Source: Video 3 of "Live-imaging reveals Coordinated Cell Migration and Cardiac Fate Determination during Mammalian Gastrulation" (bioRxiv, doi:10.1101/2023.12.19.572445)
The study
The authors film mouse embryos cultured on a light-sheet microscope from gastrulation towards heart tube formation, track single mesodermal cells by hand, and ask how their lineage and migration relate to the cell type they become.

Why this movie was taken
It is one of three example videos showing how a tracked cell's final layer and identity were judged. Embryos are T-nEGFP-CreERT2/+; R26-tdTomato; cTnnT-2a-eGFP. Tamoxifen (0.02 mg/g) given to the mother sparsely and permanently labels T/Bra-lineage cells and their descendants with tdTomato. The cTnnT-2a-eGFP reporter marks cardiomyocytes; the T allele also carries a nuclear GFP. Orange is probably tdTomato and blue probably GFP, but no colour key is given. Two panels show the same tracked cell along different axes: probably xy on the left and yz on the right. Embryos were imaged every 2 min; the printed clock, read as hours:minutes, runs from 00:02 to 18:18. Scale bar 50 µm.

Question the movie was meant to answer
How do the labelled cell, any descendants and the two fluorescent signals change over time, and where do the labelled cells lie relative to surrounding tissue in each view?

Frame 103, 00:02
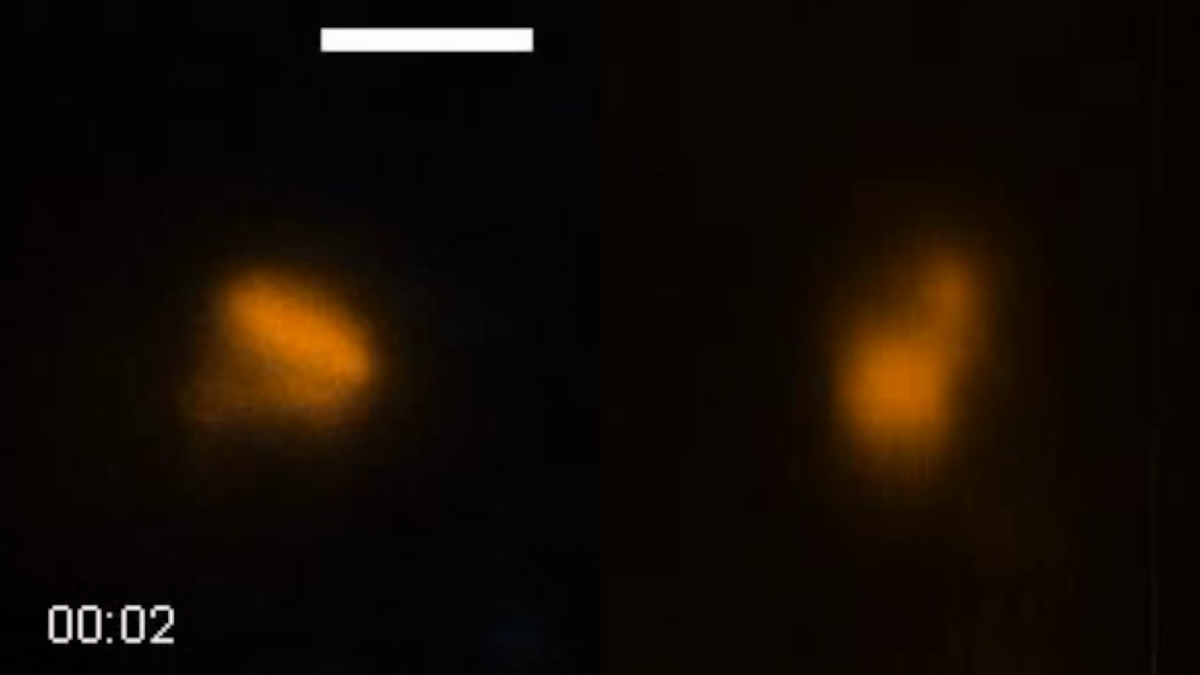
Mesoderm is being made in the gastrulating mouse embryo. Epiblast cells that switch on T/Bra pass through the primitive streak, lose their epithelial attachments and crawl away between epiblast and endoderm. From other work, early-leaving cells reach the anterior and lateral embryo, where cardiac progenitors form a crescent. Some differentiate into cardiomyocytes in the splanchnic layer, while others become endocardium, pericardium or other mesoderm. Tamoxifen lets CreERT2 recombine the reporter in a few T-expressing cells, so tdTomato records ancestry permanently, whatever the cell does later. Troponin T-driven GFP instead reports present differentiation. The opening title names this cell a myocyte progenitor, the authors' judgement of its lineage, and identifies the two views as xy and yz.

At the start, tdTomato fills an isolated cell, or possibly two touching cells: the labelled mass spans roughly 40 µm, large for one mesodermal cell, though blur enlarges it. It has a bright elongated part with a fainter flank, and the depth view shows a rounded body with a narrower extension. That could be a migrating cell's protrusion or a second cell. Almost no GFP is detectable in or around it, consistent with mesoderm that has not begun cardiac differentiation. Without visible surrounding tissue, its layer cannot yet be assigned.

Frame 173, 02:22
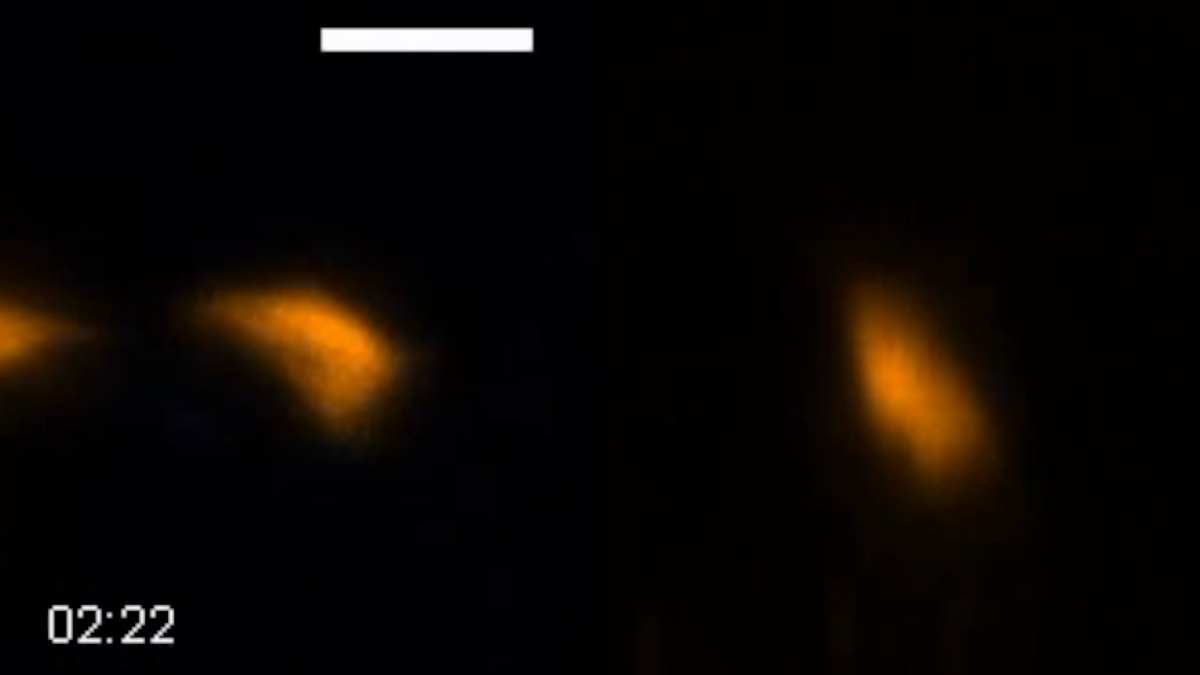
The tracked mesodermal cell divides. It first remodels as a motile mesenchymal cell does, losing its faint flank and stretching into one elongated body by about 00:46, so the flank was probably a retracting process. It then shortens and rounds to about 35–40 µm by 01:26–01:30, as cells do before mitosis. By 01:34 the sphere has become two overlapping lobes, and by 01:38 two bodies lie about 30 µm apart with a narrow waist between them. Actomyosin cytokinesis probably made this cut within minutes.

The daughters part quickly. Their centres are nearly 50 µm apart by 01:50 and 60 µm by 01:58, roughly 1.5 µm per minute of separation, about what two cells crawling in opposite directions at the mean 0.67 µm per minute reported for embryonic mesoderm would give (PMC6450669). The tracked daughter thins, then curves and sends a tapering process back toward its sister, which tapers toward it in turn by 02:22, as if a thin link still joined them. A third labelled cell, out of focus at the field's edge, is visible at the same time as both sisters and so is separate.

Neither daughter shows clear GFP, so this division precedes any visible cardiomyocyte differentiation. The view follows one daughter, so its migration distance cannot be read here.

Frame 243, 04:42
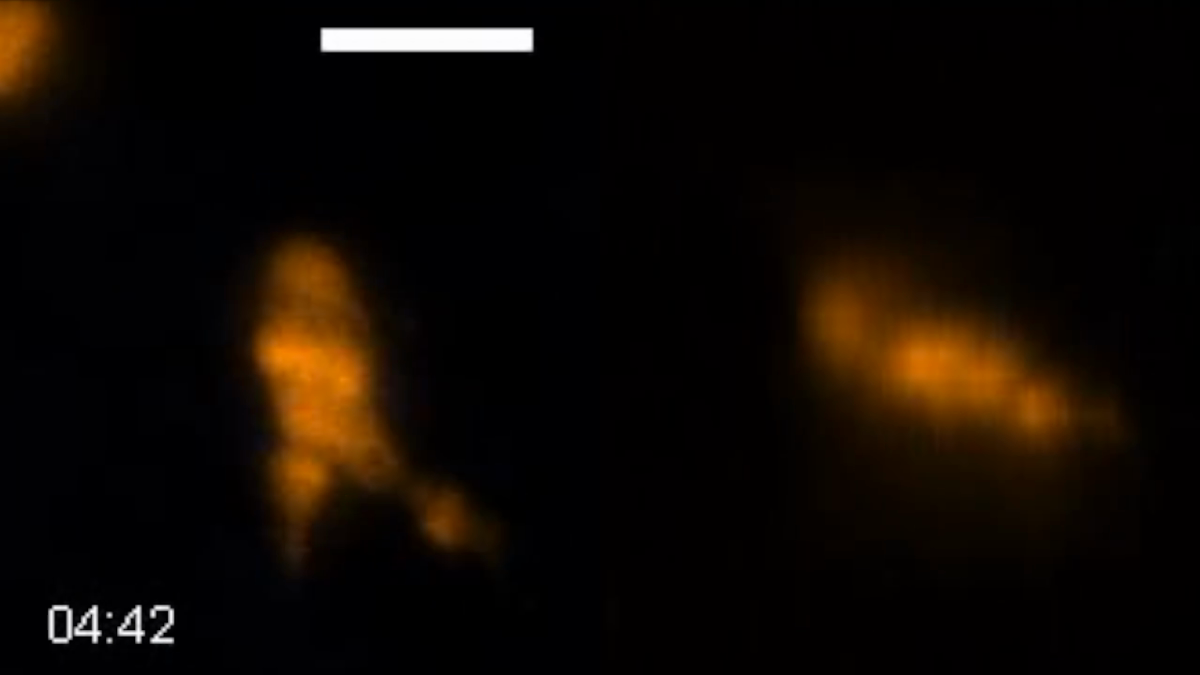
The tracked mesodermal cell leaves its compact state after division and becomes strongly elongated and protrusive. A fine thread still runs from it toward its sister at 02:34–02:38, about an hour after they divided. In other work, sister mesoderm cells stay linked by thin projections for hours (PMC6450669), so this may be such a link. The tracked cell withdraws its tapering process by 02:46 and is nearly round by 03:10, then sends out a fine process by 03:34 to 03:58. By 04:42 it spans roughly 75 µm, with one tapered process and a second, beaded one ending in a swelling. The depth view shows it drawn out obliquely, so it also reaches through the tissue. Actin-driven protrusion and adhesion to neighbours or matrix probably pull it out this way; the processes may be leading or trailing.

The compact shape at 03:10 is ragged, brief and followed by no separation, so soon after the last division it is probably retraction rather than mitotic rounding. The sister leaves along the edge of the field. A labelled cell there is now about 100 µm away and is probably the same cell, so the two are not staying together.

GFP remains undetectable. The bands at 03:34 are probably motion or scan artefacts, too widely spaced for sarcomeres.

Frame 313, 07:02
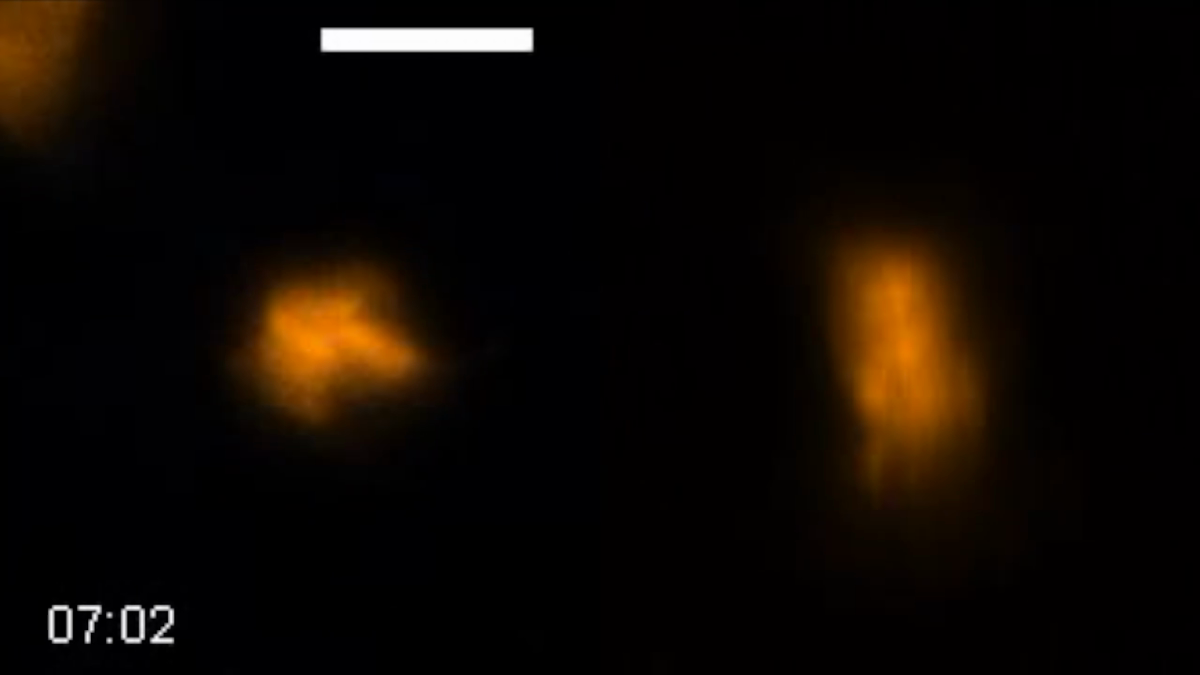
The labelled mesodermal cell withdraws its long processes and reorients, from lying stretched in the plane to standing through tissue depth. It first keeps probing: the forked processes give way to one beaded process at 05:06, which broadens by 05:26 into a foot-like end, probably a spread, adhesive protrusion. The cell then retracts quickly, leaving only faint strands by 05:50, and is compact, about 40 µm across, by 06:38. By 07:02 its in-plane outline is short, but the other view shows it spanning roughly 60 µm. The in-plane length matches the width of that second view throughout, so its tall axis is probably depth.

Protrusion through the mesoderm could produce this turn, as could tissue folding that tilts the cell; axial blur exaggerates it. The notched shape at 06:38 might mean division, but no daughters separate, and two stacked cells cannot be excluded. The neighbour stays about 95 µm away. GFP remains undetectable, so cardiomyocyte differentiation is still not evident.

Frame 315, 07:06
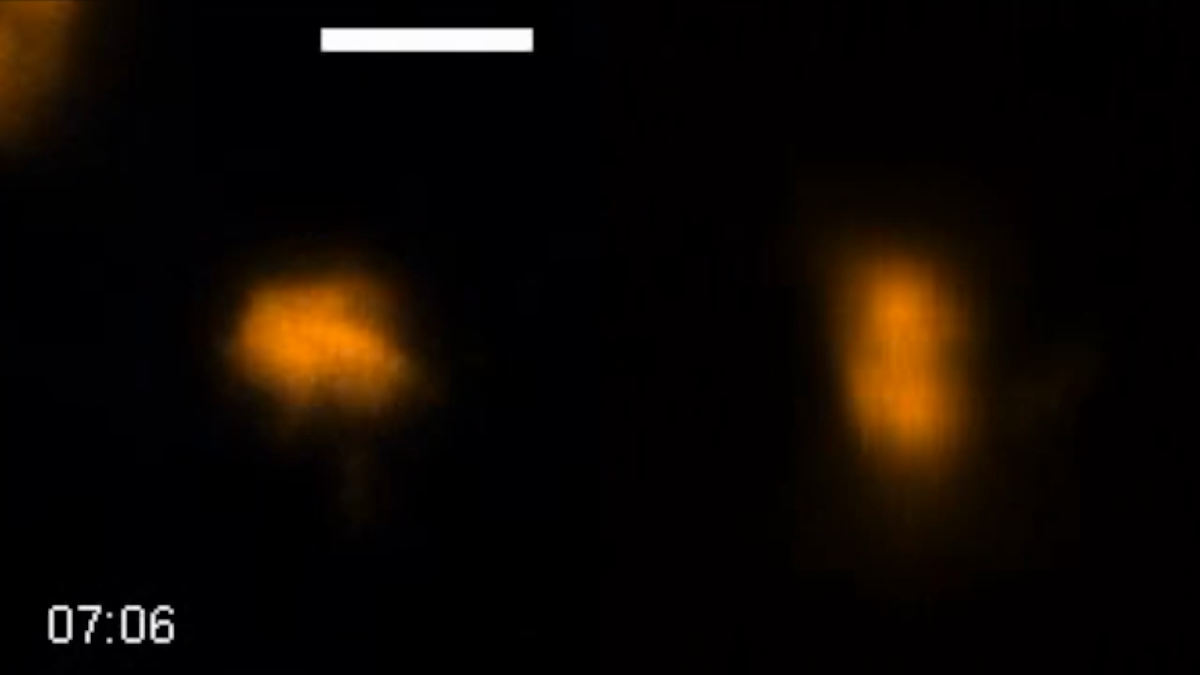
The tracked mesodermal cell is probably contracting and pulling in its blunt protrusions, much as it did before 06:38. In four minutes its side lobe merges back into the body and the notch fills. Through depth its body hardly changes, staying a little over 50 µm tall, and loses only the thin tail at one end, so the upright posture persists. Cortical actomyosin contraction could do this so quickly.

A very faint process about 25 µm long now points away from the body. Matching faint signal lies at a similar distance to the side in the depth view, so this is probably a real, thin extension. It could be a new filopodium-like probe or a retraction fibre left as the cell pulled in; one time point cannot distinguish them.

The depth view hints at two brighter ends, but no cleft separates them, so division is not shown. GFP remains undetectable.

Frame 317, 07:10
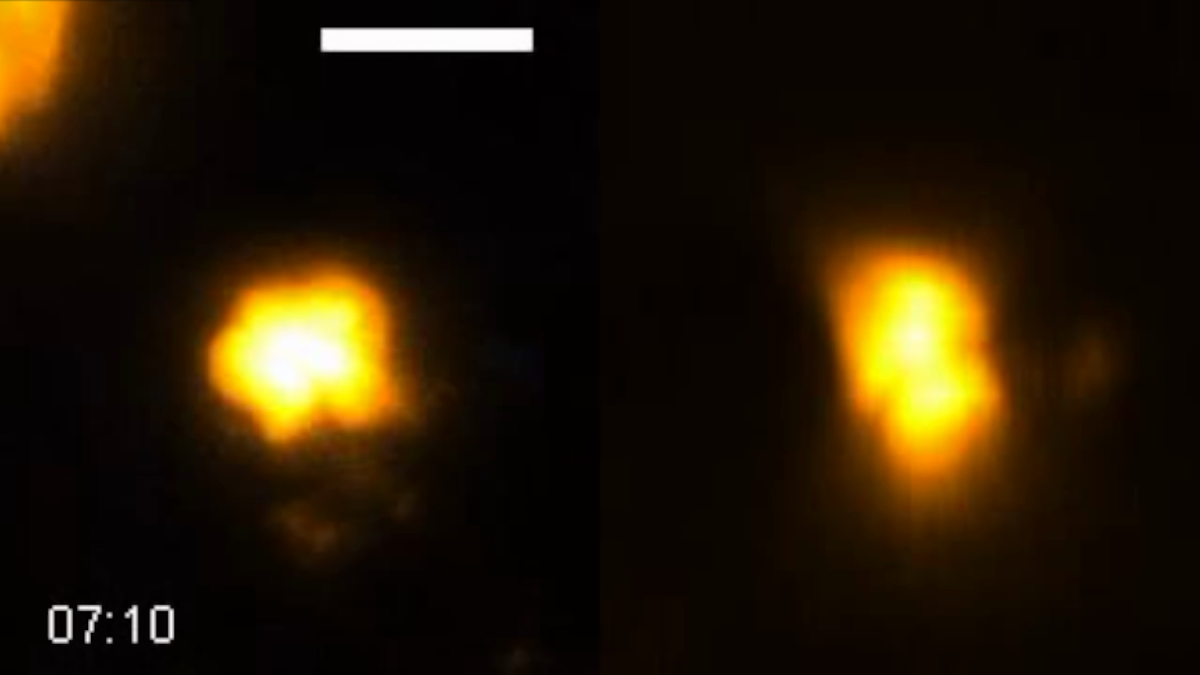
The tracked mesodermal cell stays compact and lobed after withdrawing its protrusions. The depth view shows two bright lobes meeting at an oblique constriction, notched on both sides, so an early furrow has to be considered. However, the outline is ragged and unevenly lobed, whereas this cell's parent was a smooth sphere just before dividing at 01:34. The lobes also remain broadly joined. One contracting cell with blunt lobes, perhaps shaped by cortical actomyosin, is therefore the likelier reading, although two touching labelled cells are not excluded.

The sudden brightening is not new tdTomato synthesis. The neighbour and faint debris brighten together within four minutes, so illumination or display scaling probably changed, which also sharpens the lobes and enlarges the apparent body.

The faint process now appears as flecks roughly 20 µm beyond the body, at a similar distance in both views. They may be remnants of a retraction fibre, or parts of a process too thin to see whole. No distinct GFP appears; the white core is probably saturation, which could hide a weak GFP signal.

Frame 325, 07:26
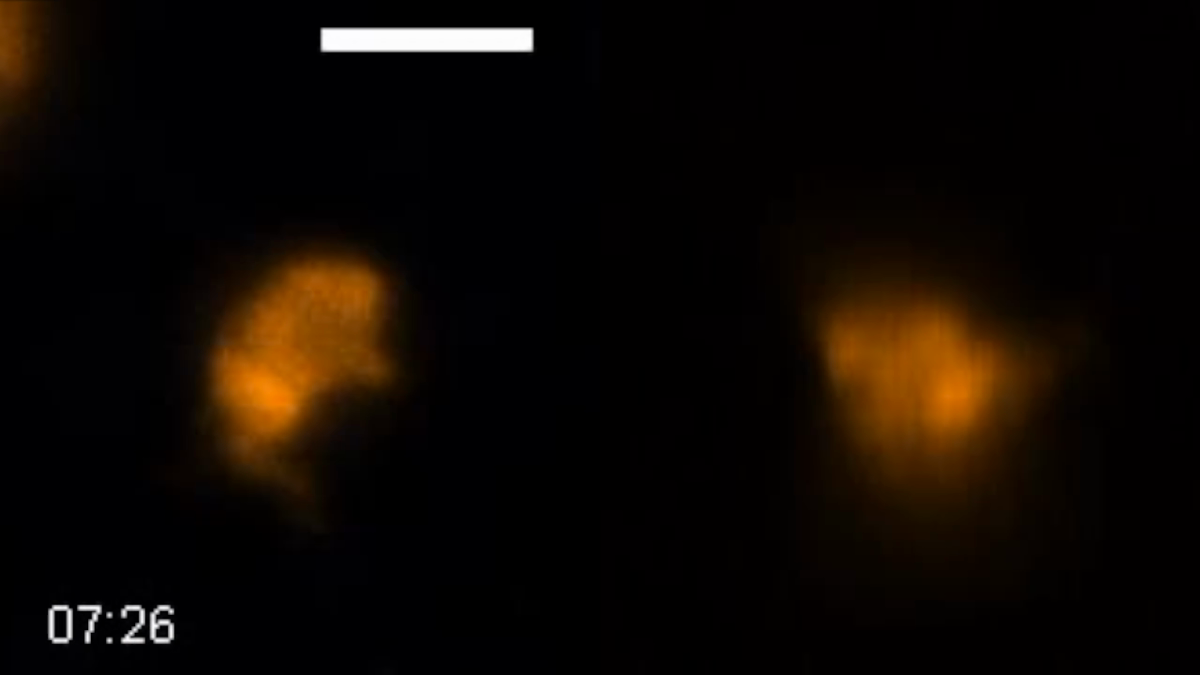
The tracked mesodermal cell leaves its compact state and spreads again, flattening from its upright posture into the plane. By 07:18 it has pushed out a broad, forked protrusion, and by 07:26 this has narrowed to one tapering process from a curved body, about 65 µm long in all. Its depth falls to about 40 µm. Extension within eight minutes fits actin-driven protrusion, though tissue tilt could contribute to the turn.

The new protrusion occupies the side where the flecks lay, in both views, so they were more likely parts of a thin living process than retraction remnants.

The lobes seen at 07:10 do not separate; the cell spreads as one body instead, so they were not a furrow. A compact bright region still sits against a broader, dimmer one, which is probably a thicker part of the cell body.

The neighbour dims in parallel, so the tdTomato drop is probably illumination or scaling. With saturation gone, GFP is still undetectable.

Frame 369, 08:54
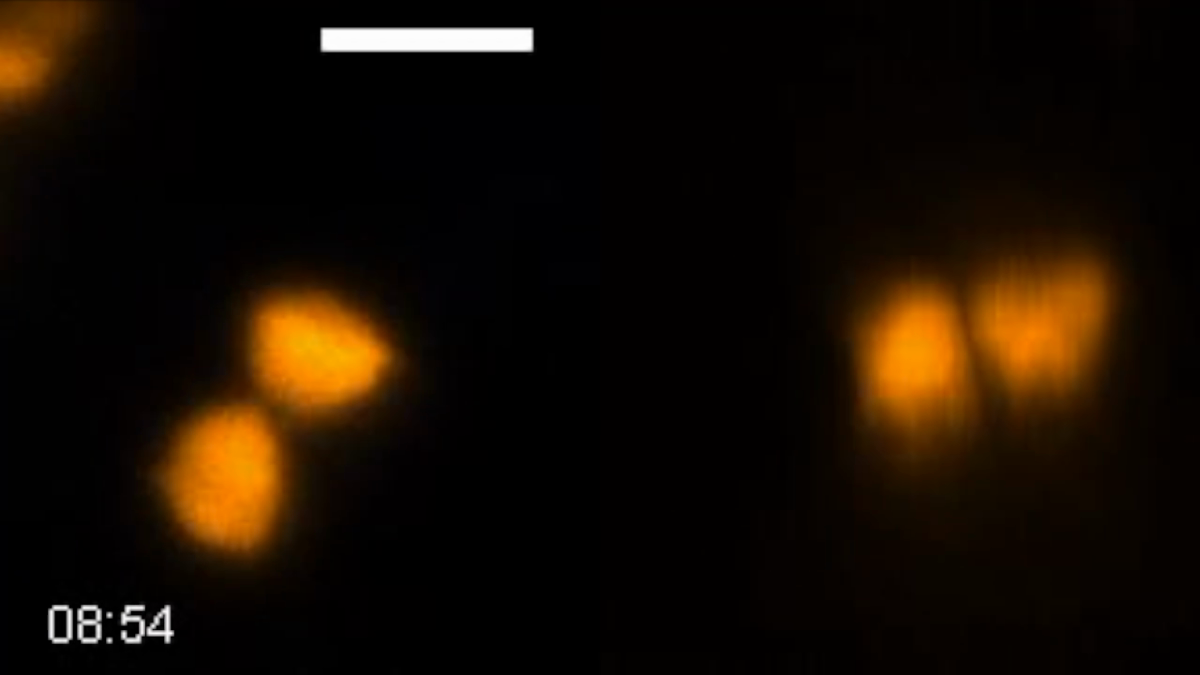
The tracked mesodermal cell divides again, leaving two similar tdTomato-positive daughters. It kept probing first: spread and triangular at 07:42, waisted by 07:58, then drawn out to about 70 µm by 08:10 to 08:22. It withdrew these processes by 08:38, becoming a compact teardrop, and was a smooth sphere about 40 µm across by 08:46, as in mitotic rounding. At 08:50 a deep furrow has already pinched it into two touching lobes, so an actomyosin ring probably made the cut within about four minutes. By 08:54 two bodies, each about 30 µm across, lie 35 to 40 µm apart centre to centre, with a cleft in both views. They nearly touch at one point, where a midbody bridge could persist, and one already tapers outward, perhaps starting to re-spread.

About 7 h 10 min have passed since this cell's own birth at 01:34–01:38, one full cycle spent mostly extending and withdrawing processes.

The labelled neighbour stays about 100 µm away. GFP remains undetectable in both daughters, so this division also precedes any visible cardiomyocyte differentiation here.

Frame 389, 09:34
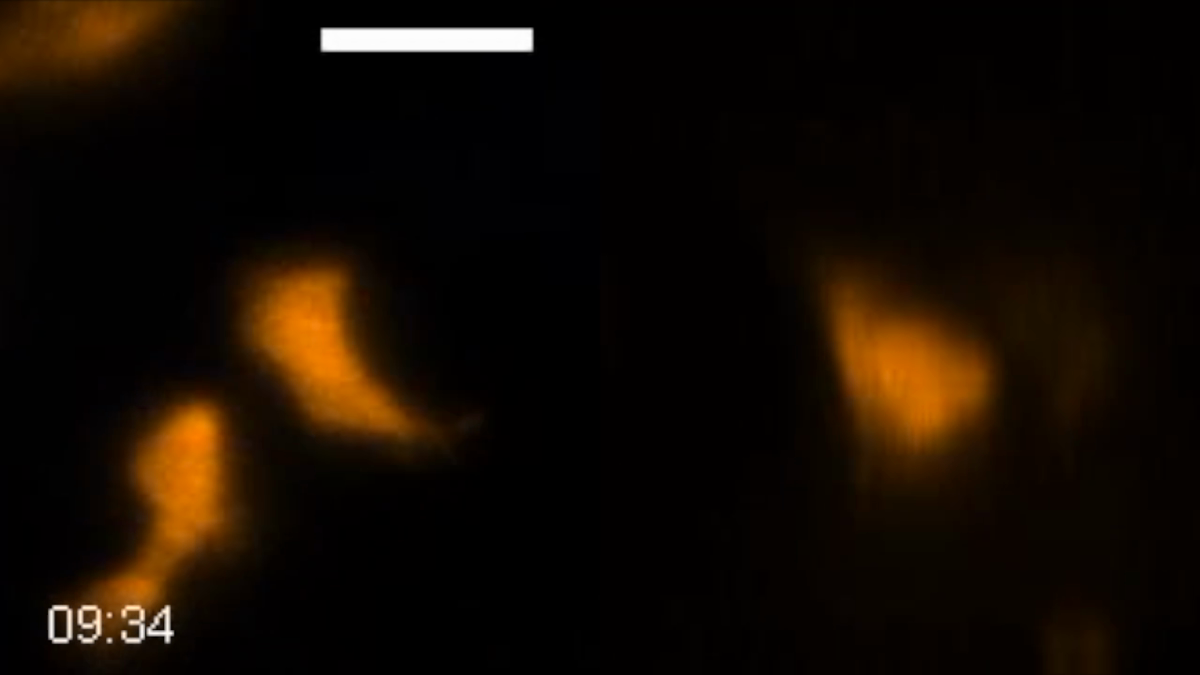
The two daughters leave the rounded state and resume mesenchymal probing, but not in step, which supports the division reading. The sister re-spreads first: by 09:02 it tapers toward the tracked daughter and extends the opposite way, and by 09:10 it is a long column, later a body with a narrow neck and distal swelling. The swelling could be a touching labelled cell, though continuity at 09:34 favours a protrusion.

The tracked daughter stays round until about 09:18, bearing only thin threads, then stretches within 16 minutes into a curved cell about 60 µm long. Its new process emerges where those threads lay, so retraction fibres or filopodia may have guided re-spreading.

The sisters' facing tips fit a persisting bridge until about 09:10; a clear gap opens by 09:34, so any link has probably broken or become too thin to see. The sister's loss from the depth view means it left that section, since it remains bright in plane. GFP stays undetectable in both, so neither yet shows cardiomyocyte differentiation.

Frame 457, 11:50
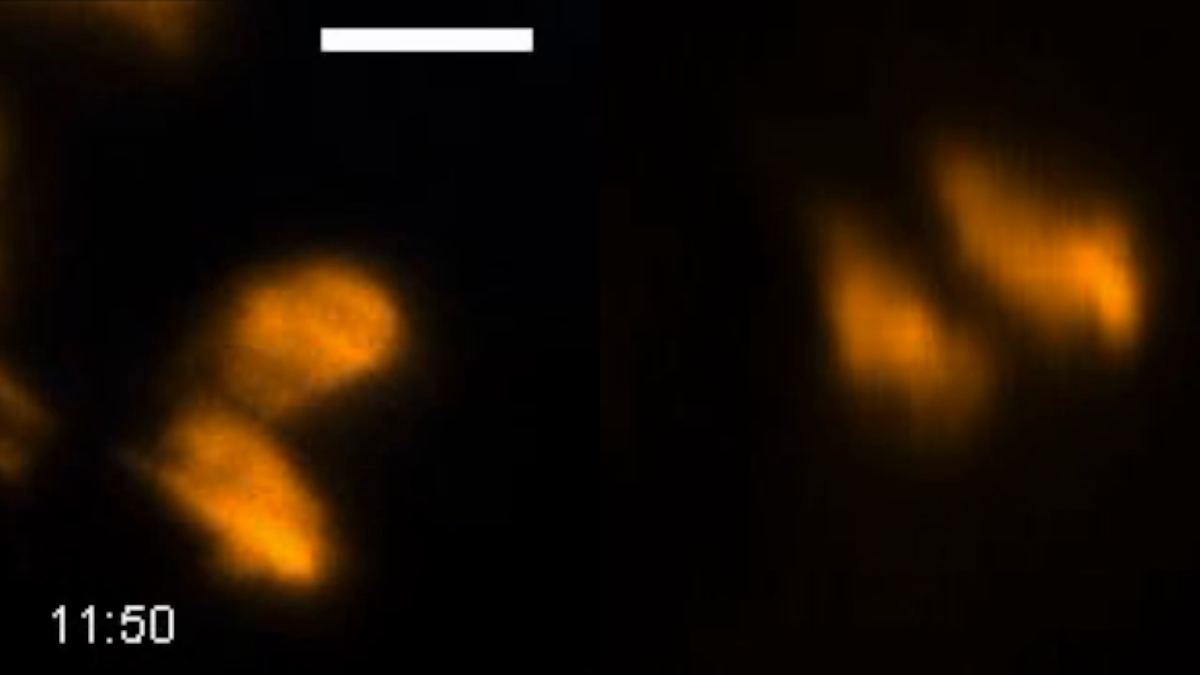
The sister cells stay motile but do not disperse: their centres remain roughly 40–50 µm apart in plane, and their near ends repeatedly approach and meet. The sister withdraws its long distal process by 09:58, so the swelling was probably its tip, and probes sideways before stretching to about 60 µm by 11:02. The tracked daughter turns triangular and extends a broad, dim lobe toward it by 11:02, when their near tips already appear to touch; faint strands then bridge the rest of the gap at 11:26 to 11:34. These protrusions could help maintain contact, perhaps stabilised by cadherins, although tissue confinement could also hold the cells together.

By 11:50 both are smoother and less branched, their bodies appear to touch in plane, and the sister has re-entered the depth section. There they lie as parallel, similarly tilted bodies, offset by about 15–20 µm in depth, with a dark cleft between them. They may therefore overlap without adhering broadly. Their shared tilt might reflect a common tissue layer, but unlabelled surroundings leave that unresolved. Neither shows detectable GFP, so cardiomyocyte differentiation is still not evident.

